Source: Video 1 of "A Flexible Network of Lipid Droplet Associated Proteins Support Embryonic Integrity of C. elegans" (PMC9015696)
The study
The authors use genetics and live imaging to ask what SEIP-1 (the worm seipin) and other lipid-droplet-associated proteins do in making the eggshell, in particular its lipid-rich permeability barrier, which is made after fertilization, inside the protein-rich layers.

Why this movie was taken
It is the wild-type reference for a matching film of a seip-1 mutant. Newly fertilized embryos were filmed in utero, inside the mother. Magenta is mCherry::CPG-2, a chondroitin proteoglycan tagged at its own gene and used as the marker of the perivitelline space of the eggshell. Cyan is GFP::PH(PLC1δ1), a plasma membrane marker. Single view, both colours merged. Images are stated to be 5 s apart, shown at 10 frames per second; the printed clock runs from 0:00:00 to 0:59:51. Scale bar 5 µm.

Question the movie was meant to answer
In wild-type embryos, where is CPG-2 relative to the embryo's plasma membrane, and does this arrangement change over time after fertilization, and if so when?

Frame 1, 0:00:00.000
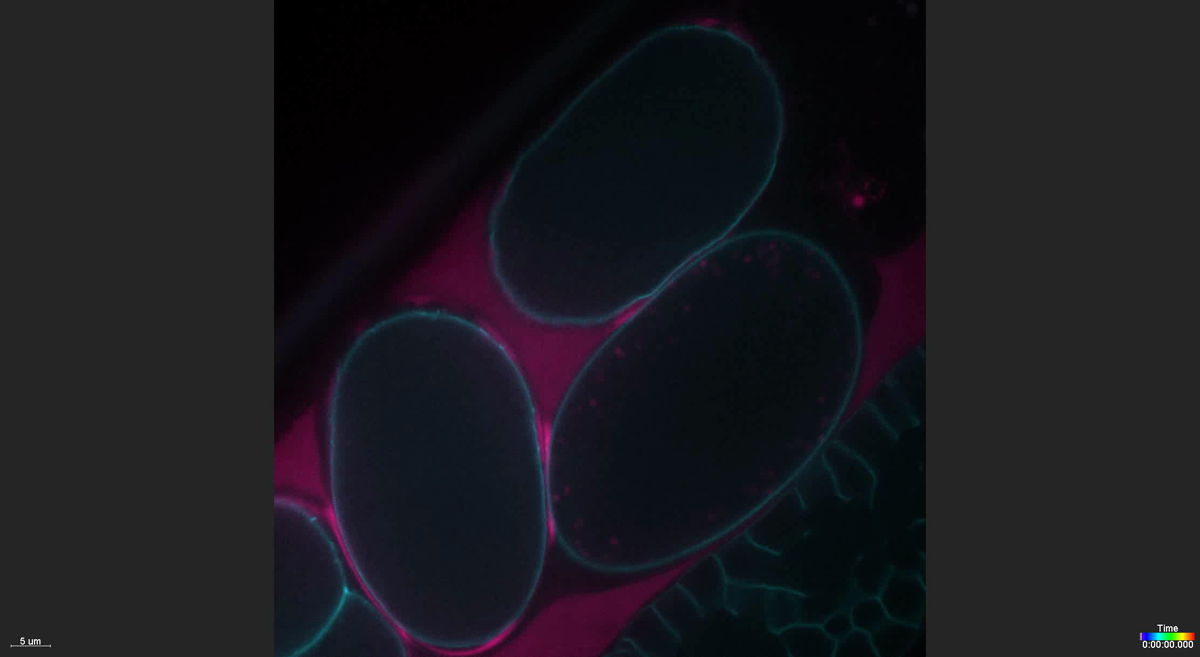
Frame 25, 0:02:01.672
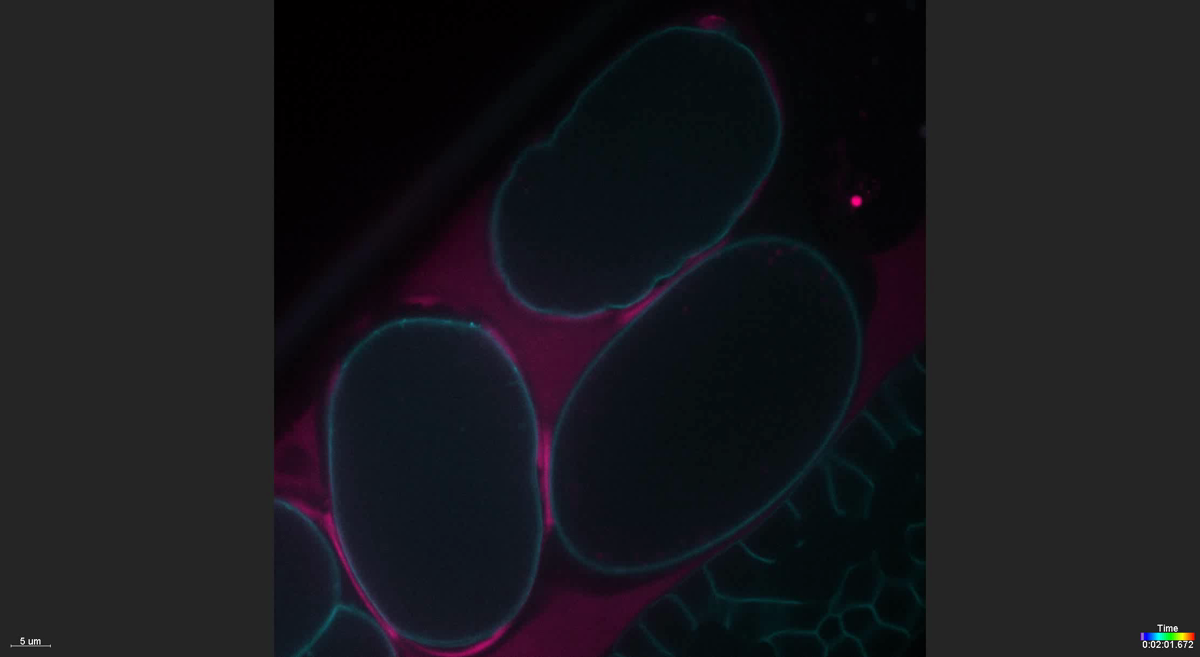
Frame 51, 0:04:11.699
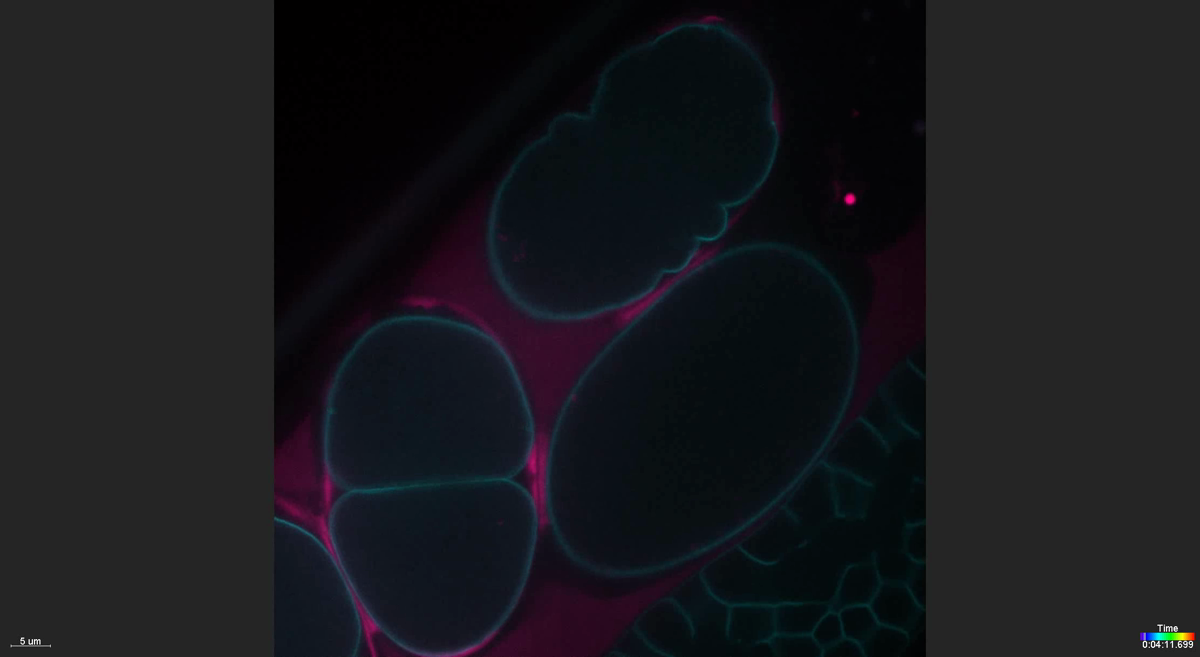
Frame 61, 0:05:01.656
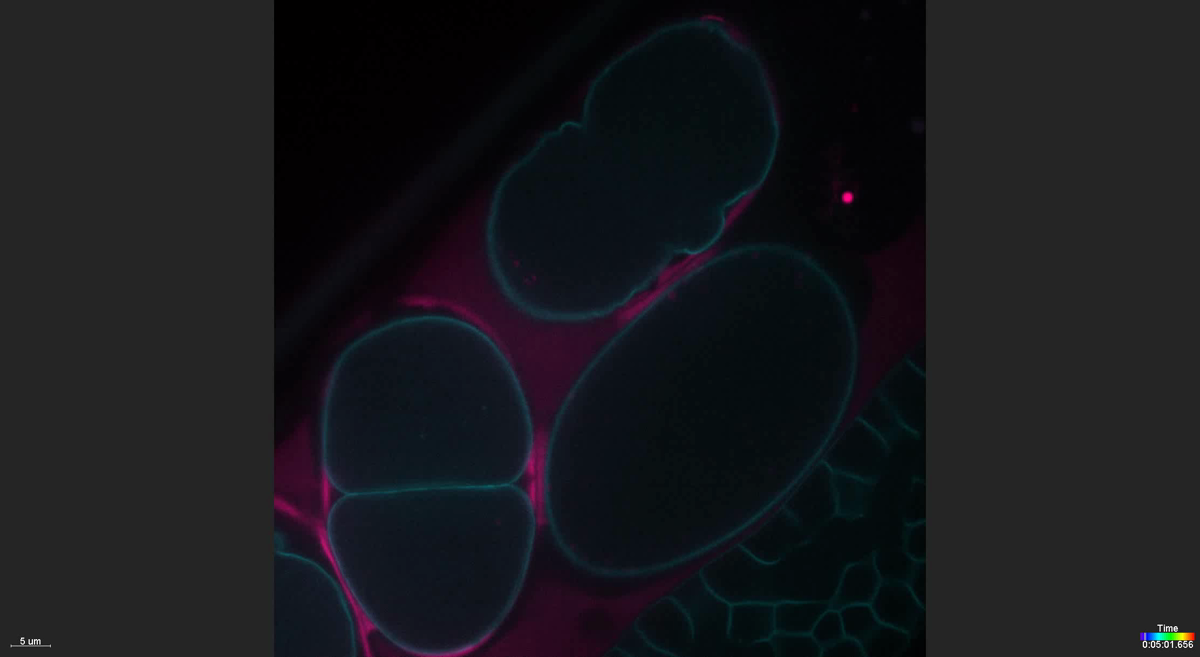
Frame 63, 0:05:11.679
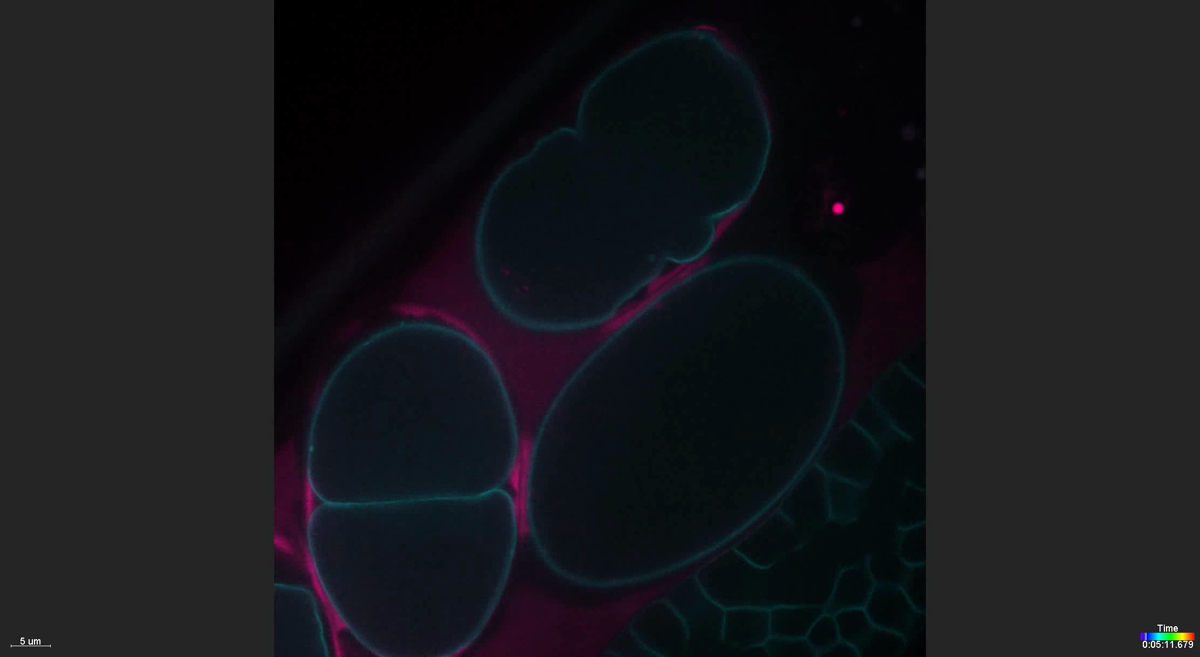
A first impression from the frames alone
The two embryos seen with internal CPG-2 puncta never develop, while those already past release do. Seen: the embryo nearest the germline loses nearly all its CPG-2 puncta by about 4 min and ruffles briefly near 8-9 min. It then stays smooth, uncleaved and without a gap for the rest of the hour. The incoming embryo, which has faint puncta when first seen, also never ruffles, pseudocleaves or divides in over 40 min. In the same uterus, the two embryos that had already lost their puncta at the start cleave and divide repeatedly. Established: normal embryos ruffle, pseudocleave and cleave within roughly this interval after anaphase I, and the permeability barrier forms between granule release and the end of meiosis. Inference: embryos caught before the barrier is complete may be selectively sensitive to mounting, anaesthesia or light. Alternatively, they are unfertilized or meiotically arrested. If so, the wild-type reference contains no normal example running from granule release to separation.

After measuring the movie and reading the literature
One young embryo stalls; cause not shown
In a one-hour film inside a normal worm, two older embryos divide on time while one of the two youngest is clearly overdue and the other was filmed too briefly to judge; the film cannot tell whether imaging, a sperm problem or something else stopped the overdue one.

The test that would settle the cause, a chromatin or sperm marker, is absent from this film, so what follows establishes a stall in one embryo and not why it stalled.

In worms the egg finishes meiosis in the uterus. At anaphase I it empties granules carrying CPG-2; the lipid barrier forms during meiosis II, and first cleavage follows about 40 min after fertilization. Embryos of several ages lie side by side here, so each is a clock for the others.

Both older embryos behave normally. The upper one ruffles, makes a deep pseudocleavage, relaxes, gains a visible gap, cleaves at about 20 min and divides again at about 36-38 min; the lower-left one also divides twice. The embryo nearest the germline is caught emptying its granules: bright internal spots drop from about 35 to about 15 by 4-5 min and to almost none after 10 min, although a weaker, noise-dominated threshold shows no early fall. At 9.0 min its membrane puckers for about one minute. The first reader called this ruffling; its briefness and lack of a furrow better fit the shallow ingressions of meiotic anaphase, so I infer that meiosis was advancing. Nothing follows for 50 min. Cleavage was due at roughly 30-35 min.

Two parts of the claim weaken. The upper, dividing embryo also has a small cluster of internal puncta moving along its cortex at frames 25-101, so puncta do not separate dividers from non-dividers. And the incoming embryo appears only at 15.9 min; cleavage was due just before the film ends, and its puncta are near noise. Only 1 of the 2 young embryos is clearly overdue.

The stalled embryo widens, and its rim regains red signal; the incoming one widens about 8%. Water entry through a poor barrier would do this, but so would flattening of the mother or a focus change.

Is filming to blame? Mounting used levamisole, beads and stiff agarose. Against it, an undivided mutant embryo in movie 2 cleaved at 49 min, two young embryos in movie 3 formed clear zones resembling pronuclei, and another laboratory saw all wild-type embryos finish meiosis in utero. Filming damage is my favourite at 45%, ahead of a sperm problem, an embryo-specific defect and delay.

The paper uses the film to say that the gap appears with ruffling, which the upper embryo supports, and does not mention the stall. The useful residue is modest: no single embryo here is followed from granule release through to gap formation.

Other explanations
(1) Unfertilized egg or defective sperm contribution, about 25% for the middle embryo, higher for the incoming one. For: no ruffling, no lasting nuclear disc in registered averages. Against: oval outline, granule loss, ingression burst; a faint transient bright patch at frames 281-308 could be a nucleus (unmeasured). Some of these events may occur without sperm, so they do not prove fertilization. (2) A defect of this embryo or strain unrelated to imaging, about 15%. Against: 61/61 wild-type dissected two-cell embryos have a gap, but embryos that never divide would not enter that count. (3) Only slow, about 15%. For: movie 2's embryo needed at least 49 min. Against: ordinary pace of the 2 neighbours. (4) Division hidden by focal plane: very unlikely for the middle embryo; possible for the incoming one, whose upper end is out of view. (5) For the widening alone: worm flattening or focus drift. Not excluded; both young embryos widen, and no neutral reference was measured.

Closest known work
Nearest opened: PMC12273631 (passages): SPE-11/OOPS-1 loss arrests fertilized oocytes in meiosis with eggshell defects; it checked wild-type embryos in utero against phototoxicity (all completed meiosis) and calls newly fertilized embryos osmotically sensitive. Same: one-cell stall at the eggshell-forming stage, in utero. Differs: mutants, not wild type. PMC5603424 (opened, passages): timing of granule release, barrier and first mitosis; eggshell mutants that stay one-celled without pseudocleavage. PMC10569601 (opened, passages): shallow ingressions throughout the cortex in meiosis I anaphase in controls, resembling the 9-min burst. PMC11288632 (opened, passages): in-utero filming at 5 s in anaesthetized worms, meiosis progressing. PMC1635065 and PMC7339059: search listing only. What is left as new: one clear uncommented stall in this film.

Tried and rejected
Ray tracing leaked into neighbours; first ellipse fit gave no output; lighter fit used. Weak-threshold puncta counts rejected as compression noise although they show no early fall. Roughness peak at 28 min, as high as the one at 9 min, rejected because nothing is visible in the frames; the 9-min burst is kept because it is visible and also appears in the texture measure. Rim red of the incoming embryo rejected: near zero where the picture shows a faint rim. No lasting nuclear disc in the middle embryo, though blastomere nuclei are visible in comparable averages; visual only, limited by focal plane. No neutral size reference was measured for the widening.

